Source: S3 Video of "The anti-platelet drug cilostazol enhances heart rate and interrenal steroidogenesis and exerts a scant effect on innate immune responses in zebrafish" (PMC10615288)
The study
Cilostazol is an anti-platelet drug that inhibits phosphodiesterase 3, an enzyme that breaks down cAMP. The authors keep zebrafish embryos in water containing the drug and examine heart rate, the cortisol-producing interrenal tissue, and neutrophils and macrophages after tail fin amputation.

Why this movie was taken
It is the drug-treated example in a set of three; the other two show a blank control and a vehicle (DMSO, 0.18%) control. One live wild-type embryo, 3 days post-fertilization, kept in 100 µM cilostazol (the highest dose used) from 10 hours post-fertilization. Single view, transmitted light with contrast-enhancing oblique illumination on a stereomicroscope; no fluorescent marker, so colours are not reporters. Heartbeat was measured from pixel changes over time in a chosen part of the heart region. The methods give recording at 25 frames per second; the file has 577 frames. No clock or scale bar is visible in the frames provided.

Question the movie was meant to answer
How does the heart beat, and at what rate, in an embryo exposed to this dose of the drug?

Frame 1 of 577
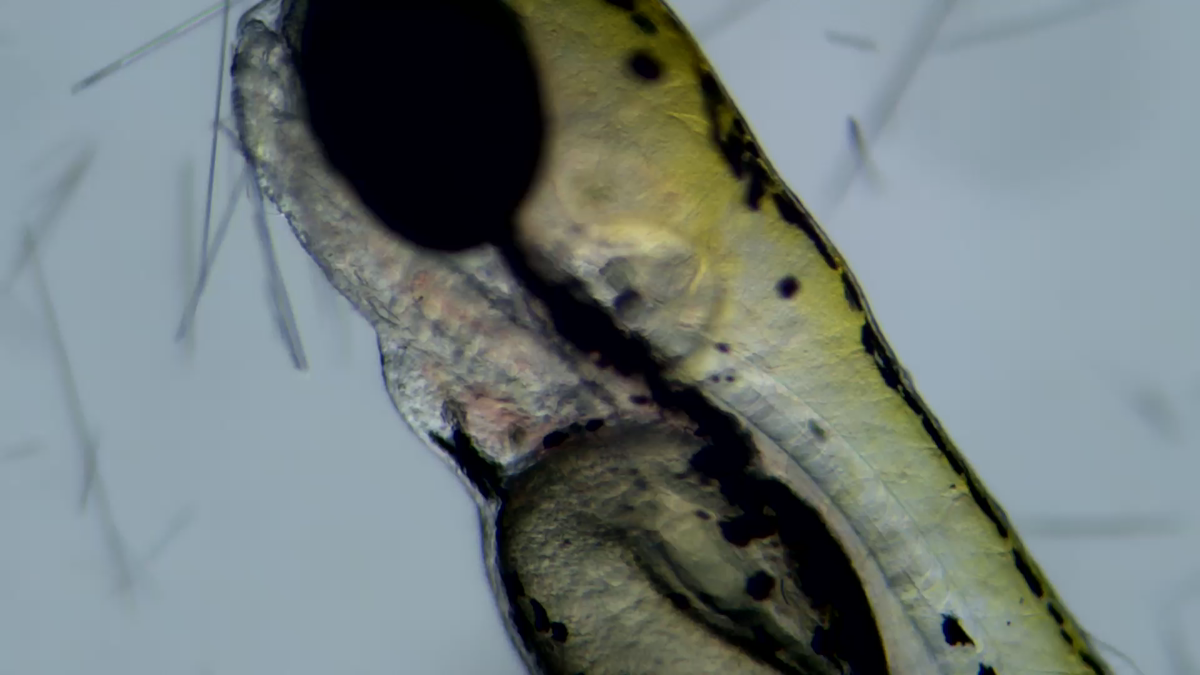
The heart of this 3-day-old embryo lies beneath the throat, between the lower head and the front of the yolk, where haemoglobin gives the tissue a blood tint. At this age a zebrafish heart normally has two main chambers: venous blood enters the atrium, crosses the atrioventricular canal into the ventricle, and leaves through the bulbus arteriosus toward the gill arches. Pacemaker cells at the venous inflow set the rhythm, usually about two to three beats per second.

Cilostazol should slow cAMP breakdown by PDE3. In other vertebrate hearts, the extra cAMP speeds pacemaker depolarization and, through PKA, increases calcium cycling in the muscle, so a faster beat is the simple prediction. Long exposure from 10 hours onward could instead alter heart development or impair function.

The embryo has formed a pigmented eye, ear vesicle, notochord and pigment cells, and still carries yolk, so the drug has not blocked overall body patterning. The pericardial region bulges only modestly, without obvious massive oedema. The needles in the water are probably precipitated drug, in which case the dissolved dose would be below 100 µM. One still cannot give the contraction phase, rate or rhythm; chamber edges are also hard to separate here.

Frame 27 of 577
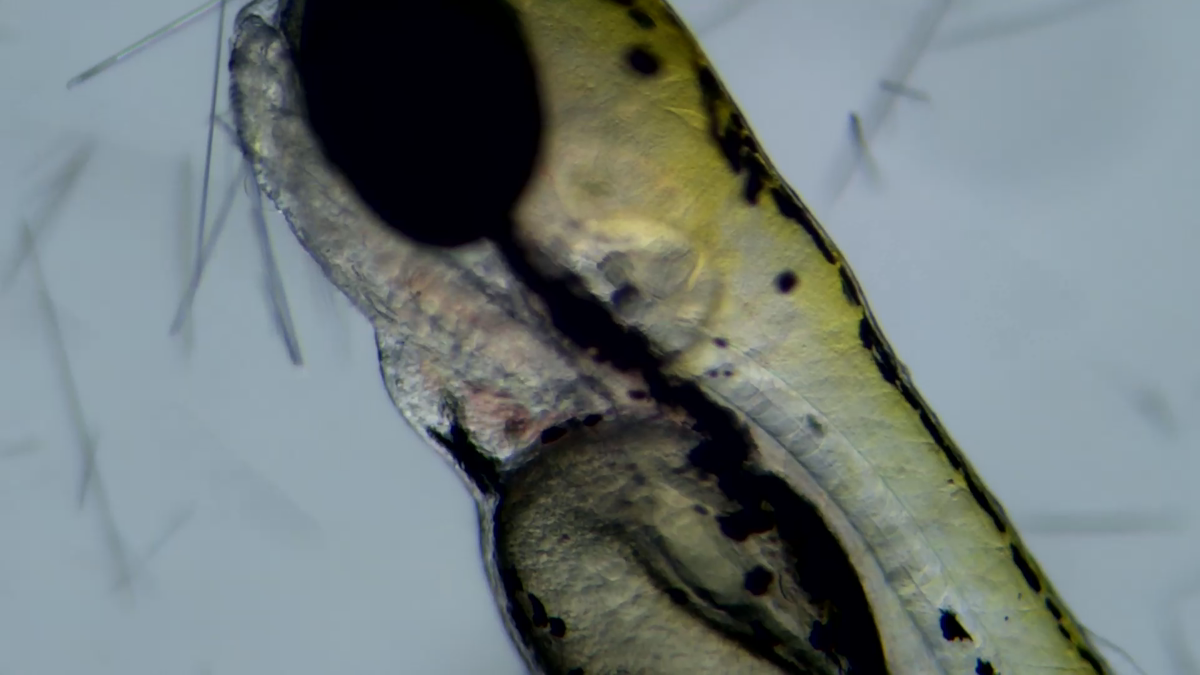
The heart is beating fast and regularly: the blood-tinted tissue against the front of the yolk darkens and pales about six times, while the ear and nearby pigment cells only bob slightly with the body. Each time it pales, a second patch nearer the throat reddens, and each time it darkens that patch fades. The yolk-side patch lies at the venous end, so it is most likely the atrium; the throat-side patch is then the ventricle. Paling is a chamber contracting, which drives blood onward and leaves a shorter light path through haemoglobin.

Pacemaker firing and calcium-driven contraction of the heart muscle therefore persist after more than two days in cilostazol, so this dose has not stopped the heart. Ventricular filling returns every four or five file frames. If the file kept real time at 25 frames per second, that would be more than five beats per second, well above the usual rate at this age. A rise in cAMP could do this, but speeded-up playback could mimic it, so a drug effect cannot be claimed yet.

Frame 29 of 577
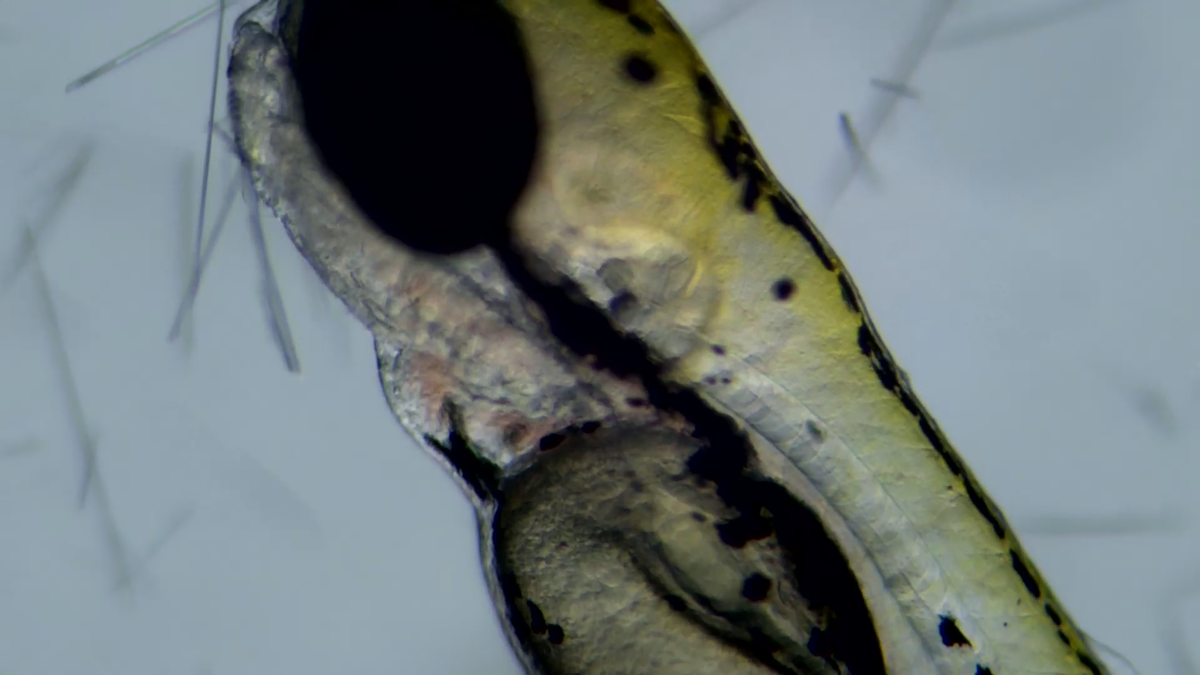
The heart passes one load of blood from chamber to chamber in the space of a frame. At the start, the blood tint sits against the front of the yolk. In the next frame it has paled there while the tissue nearer the throat and ventral body wall is deeply red, and by the current frame the yolk-side patch is darkening again while the throat-side patch is still tinted. The simplest reading is that the atrium contracts and fills the ventricle through the atrioventricular canal, then relaxes and takes in venous blood as the ventricle begins its own contraction. The order, yolk side first, supports calling the yolk-side chamber the atrium.

The reciprocal filling suggests that excitation still spreads from atrium to ventricle with a delay, so conduction probably survives the drug. The embryo as a whole jerks slightly, but too little to explain opposite changes in two places. Valve leakage cannot be judged from tint.

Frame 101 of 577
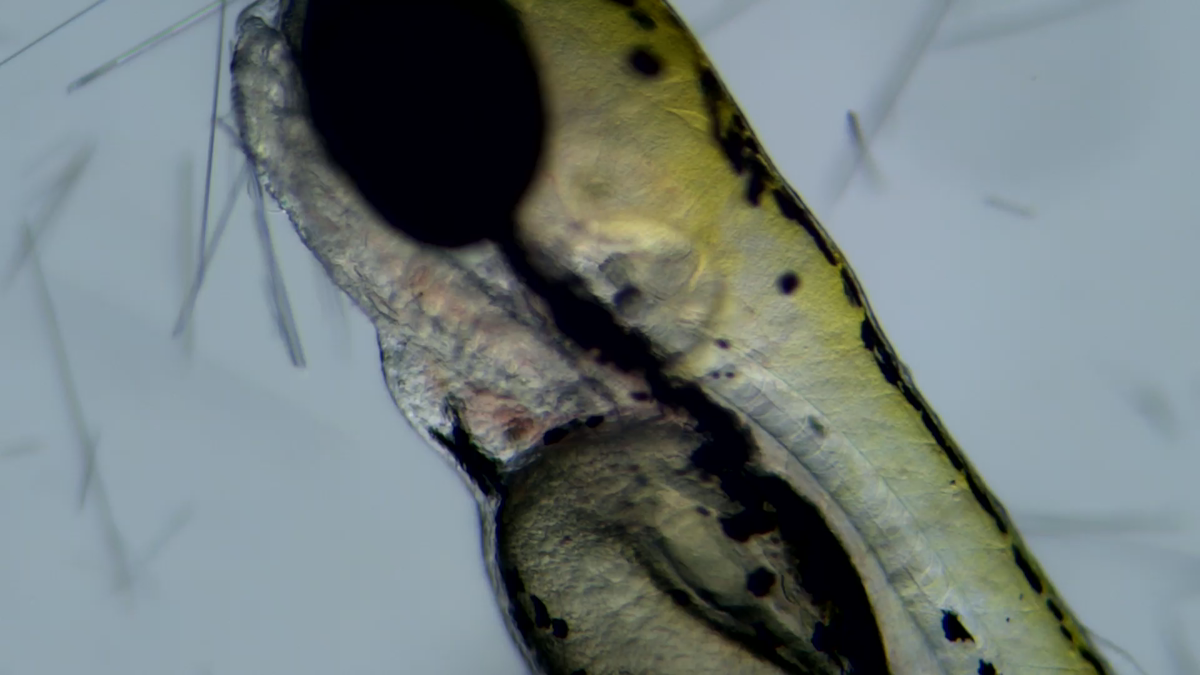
The two chambers keep trading blood over about sixteen consecutive beats, so the transfer seen earlier was part of a sustained rhythm. The tint is strongest on the yolk side at some moments and on the throat side at others, and ventricular filling returns every four or five file frames without a missed one. By the current frame the atrium is dark with blood while the ventricle has paled, which fits atrial filling as the ventricle finishes ejecting. The ear, notochord and pigment cells only shift together by a small amount, so body movement does not explain this exchange.

The ventricle's marked paling suggests that its muscle still shortens enough to expel much of its blood, although tint cannot give an ejection fraction. Underneath, each beat probably still couples a pacemaker impulse to calcium release, then clears that calcium so the chambers relax and refill. Excess cAMP could speed both steps, and the short cycle would fit that, but nothing here measures cAMP. The pericardial outline has not visibly swollen.

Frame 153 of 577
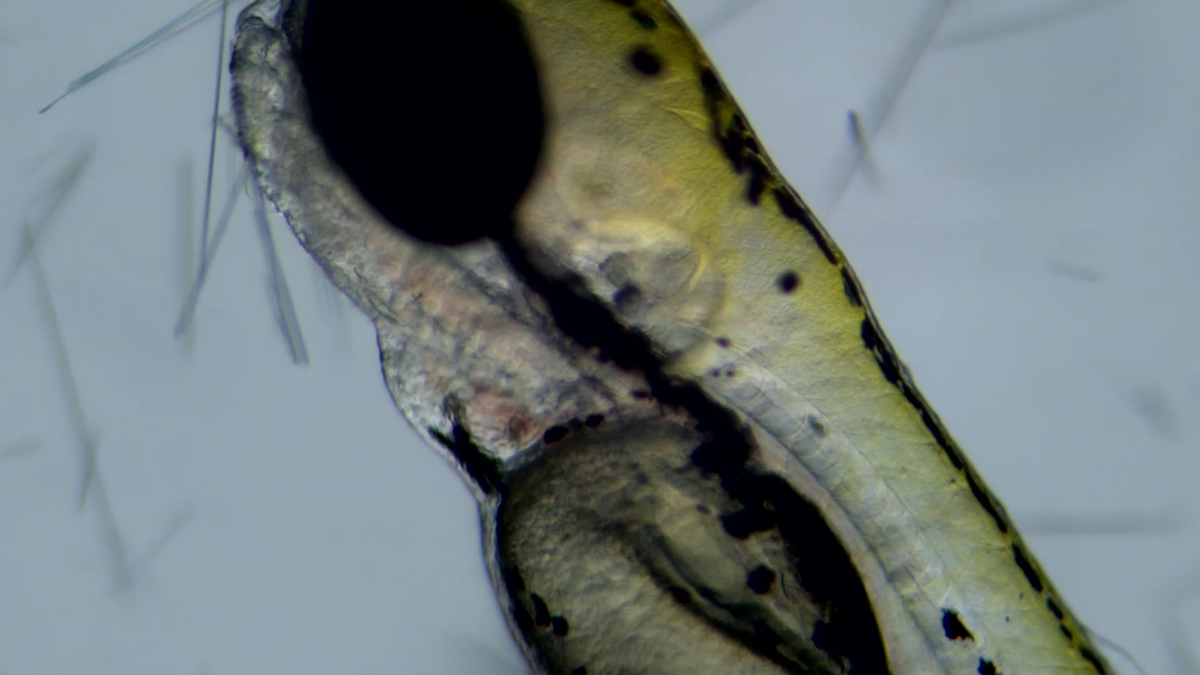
The heart keeps working as before, through about twelve more beats. Blood alternates between atrium and ventricle every four or five file frames, with no pause and no loss of depth in either chamber. In the current frame the atrium is dark with blood against the yolk and the ventricle is pale, so the heart is caught just before the next atrial contraction. The throat-side tint returns fully at each beat, which shows the ventricle relaxing and refilling each time.

The pericardial outline and trunk stay nearly still, so no swelling develops on this short timescale. Outside the animal, loose needles drift passively through the water. If they are drug crystals, the embryo is bathed in a suspension with less cilostazol dissolved than the nominal dose. The steady short cycle means that the pacemaker fires evenly; whether raised cAMP makes it fire faster cannot be told from this embryo alone.

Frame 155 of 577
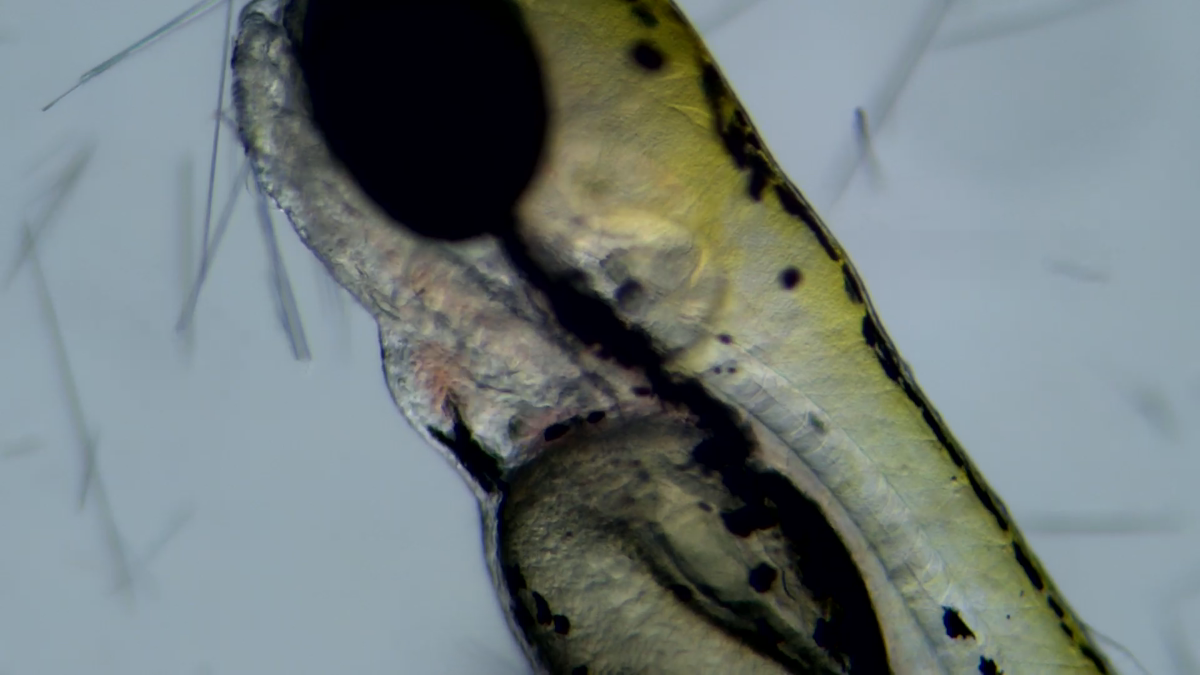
The atrium contracts and passes its blood to the ventricle, a single transfer caught step by step. At the start, blood tint lies mainly against the front of the yolk. It then begins to shrink there and spread toward the ventral body wall, and by the current frame the yolk-side chamber holds only a small grey remnant while the throat-side chamber is clearly red. The ear and pigment cells barely move, apart from a slight jerk of the body as the transfer begins, so this is blood flow, not body movement.

A wave of depolarization has probably swept through the gap-junction-coupled atrial muscle and triggered calcium entry, while conduction delay at the atrioventricular canal leaves the ventricle relaxed enough to fill.

The near-complete paling argues for effective atrial shortening despite the drug. The transfer takes one to two file frames of a beat that lasts about 4.4, so atrial emptying occupies roughly a quarter to a half of the cycle.

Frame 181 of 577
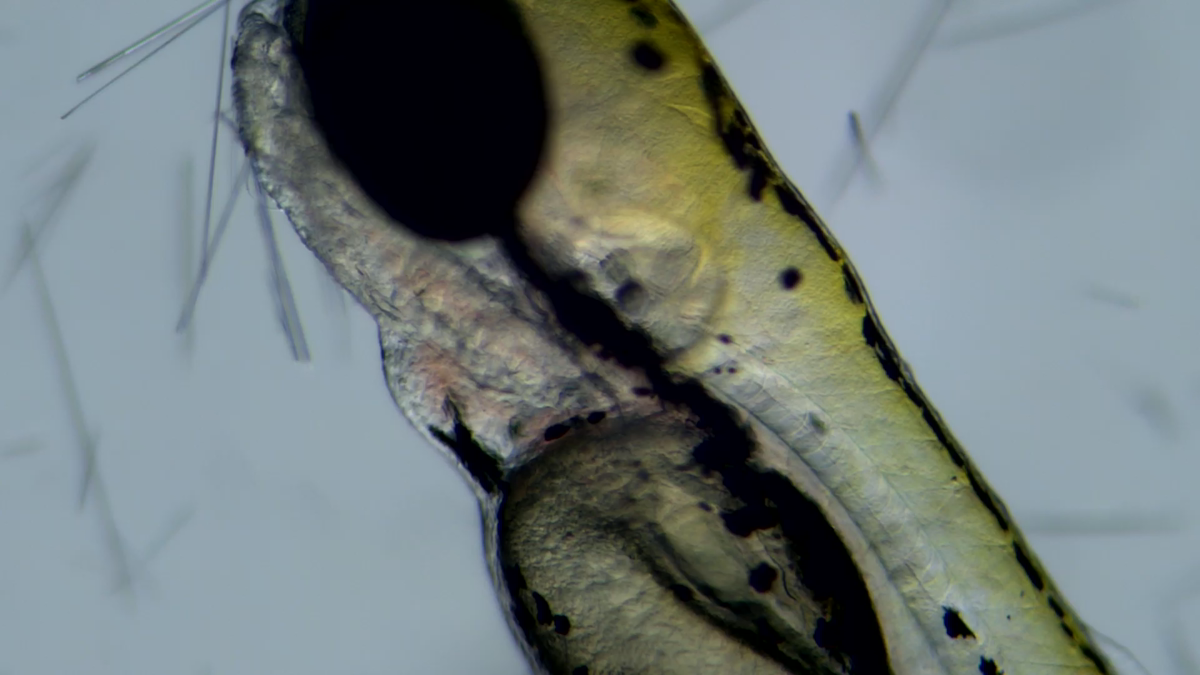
The heart completes about six more cycles, with the ventricle emptying and refilling in each. The throat-side chamber is still red with the blood it has just received, then pales almost completely while blood tint returns to the yolk-side atrium, and the exchange repeats every four or five file frames. Just before the current frame the atrium is loaded and the ventricle pale; in the current frame the atrium has emptied and the ventricle is reddening, so the next filling is under way.

The ventricle's emptying probably follows calcium release and actomyosin shortening that push blood into the bulbus, although the outflow itself is not visible. The atrium fills meanwhile, so blood is already waiting for the next atrial contraction. Full paling and refilling in such a short cycle imply that calcium is cleared and the muscle relaxes between beats, with no sign of lasting contracture under cilostazol. No beat is skipped in this stretch.

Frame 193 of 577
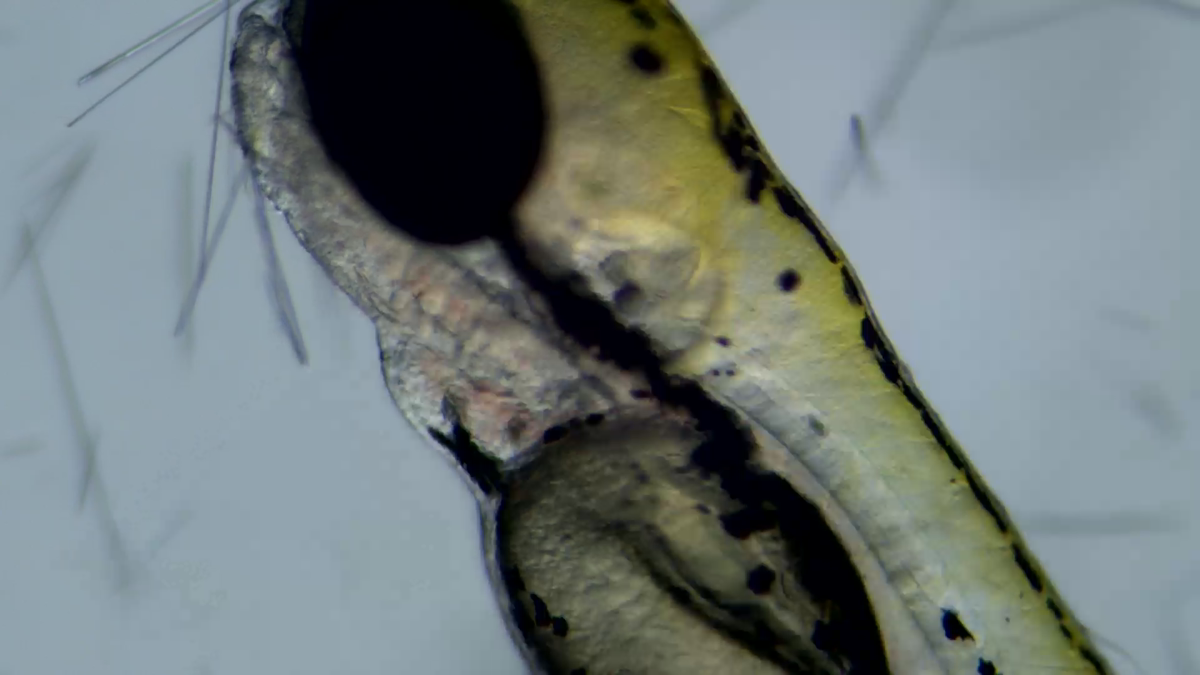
The heart runs through nearly three filling-and-emptying cycles in this short stretch. The ventricle fills right after the start, then twice more, with the atrium loading between fillings. By the current frame the atrium is loaded again and the ventricle has paled to a trace, so another transfer is due.

The fillings are four frames apart here and four or five throughout, about 4.4 on average. If the file kept real time at 25 frames per second, that would mean about 5.7 beats per second. A fast rhythm would fit cAMP-driven pacemaker acceleration and faster calcium uptake, but the playback speed is not certain and there is no control here, so the drug link stays tentative.

A shadow passing across trunk and water briefly dims everything beneath it, so the pigment cells have not paled; it could also contaminate a pixel-based heartbeat trace. The exchange of blood between chambers continues through it at its usual pace.

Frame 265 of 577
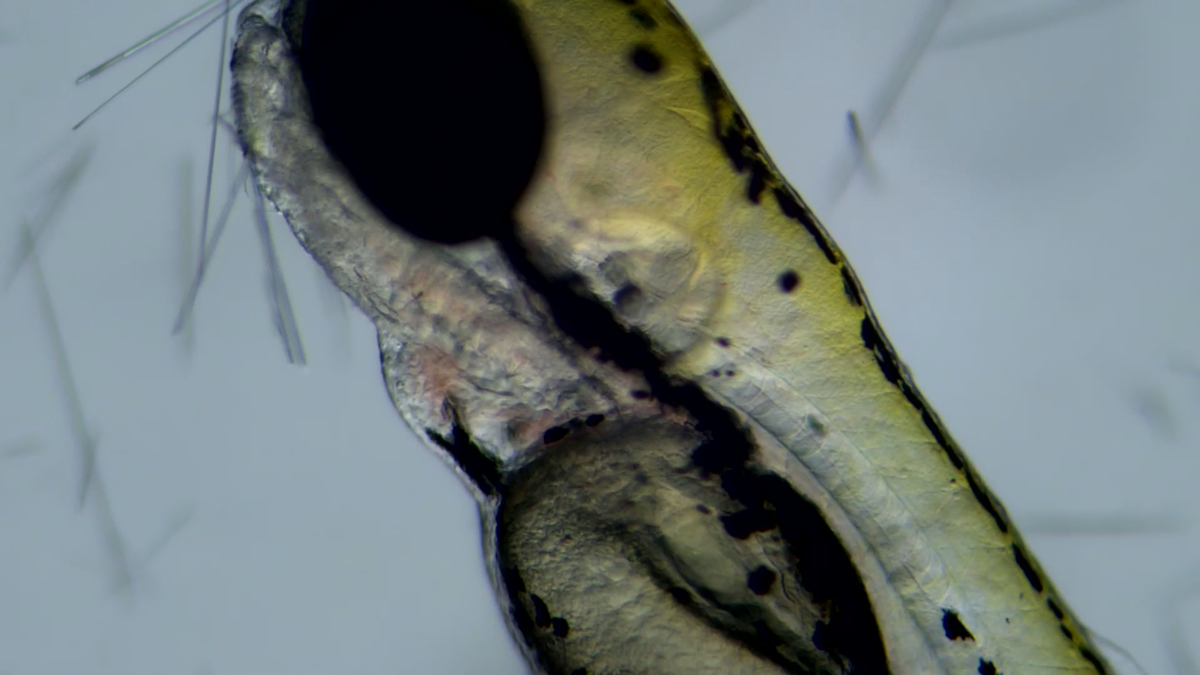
The heart keeps a steady two-chamber rhythm, with phases that match closely when they recur. The yolk-side atrium holds blood, the throat-side ventricle reddens as the atrium pales, the atrium starts refilling while the ventricle is still tinted, and then the ventricle pales. About seventeen ventricular fillings follow one another four or five file frames apart, and the current frame shows the last of them, a filled ventricle with only a remnant of blood in the atrium.

The spacing stays near 4.4 file frames from beginning to end, so the pacemaker fires regularly and atrioventricular conduction keeps a stable delay, with no dropped beat. At 25 frames per second this is about 5.7 beats per second. Raised cAMP would be expected to quicken the pacemaker and to speed relaxation enough for the chambers to refill in such a short cycle; this embryo does refill, but its tint does not report cAMP. The pericardium does not visibly swell.

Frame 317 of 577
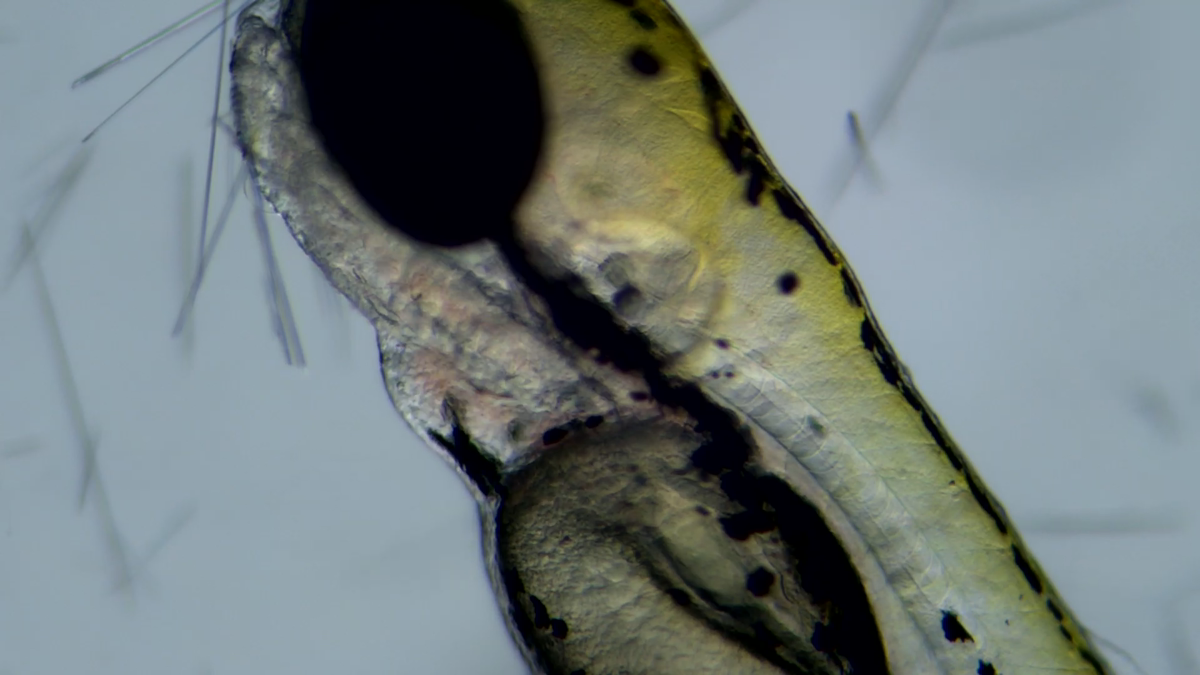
The heart keeps cycling blood between its chambers. Through about eleven beats the ventricle fills, fades as the yolk-side atrium darkens, and fills again. Just before the current frame the atrium was loaded and the ventricle pale; by the current frame the atrium has emptied to a grey remnant and faint pink has appeared in the ventricle, so a new ventricular filling has begun. The ear and pigment cells hold position, and the pericardium does not swell.

The beat still lasts about 4.4 file frames, so eight beats take 35 frames, which is why the same phases recur at that separation. The regularity points to one pacemaker in control, with excitation reaching the ventricle at every beat. If the file kept real time, about 5.7 beats per second would be fast enough to fit cAMP-driven pacemaker acceleration, but one treated embryo cannot show that the drug causes it.

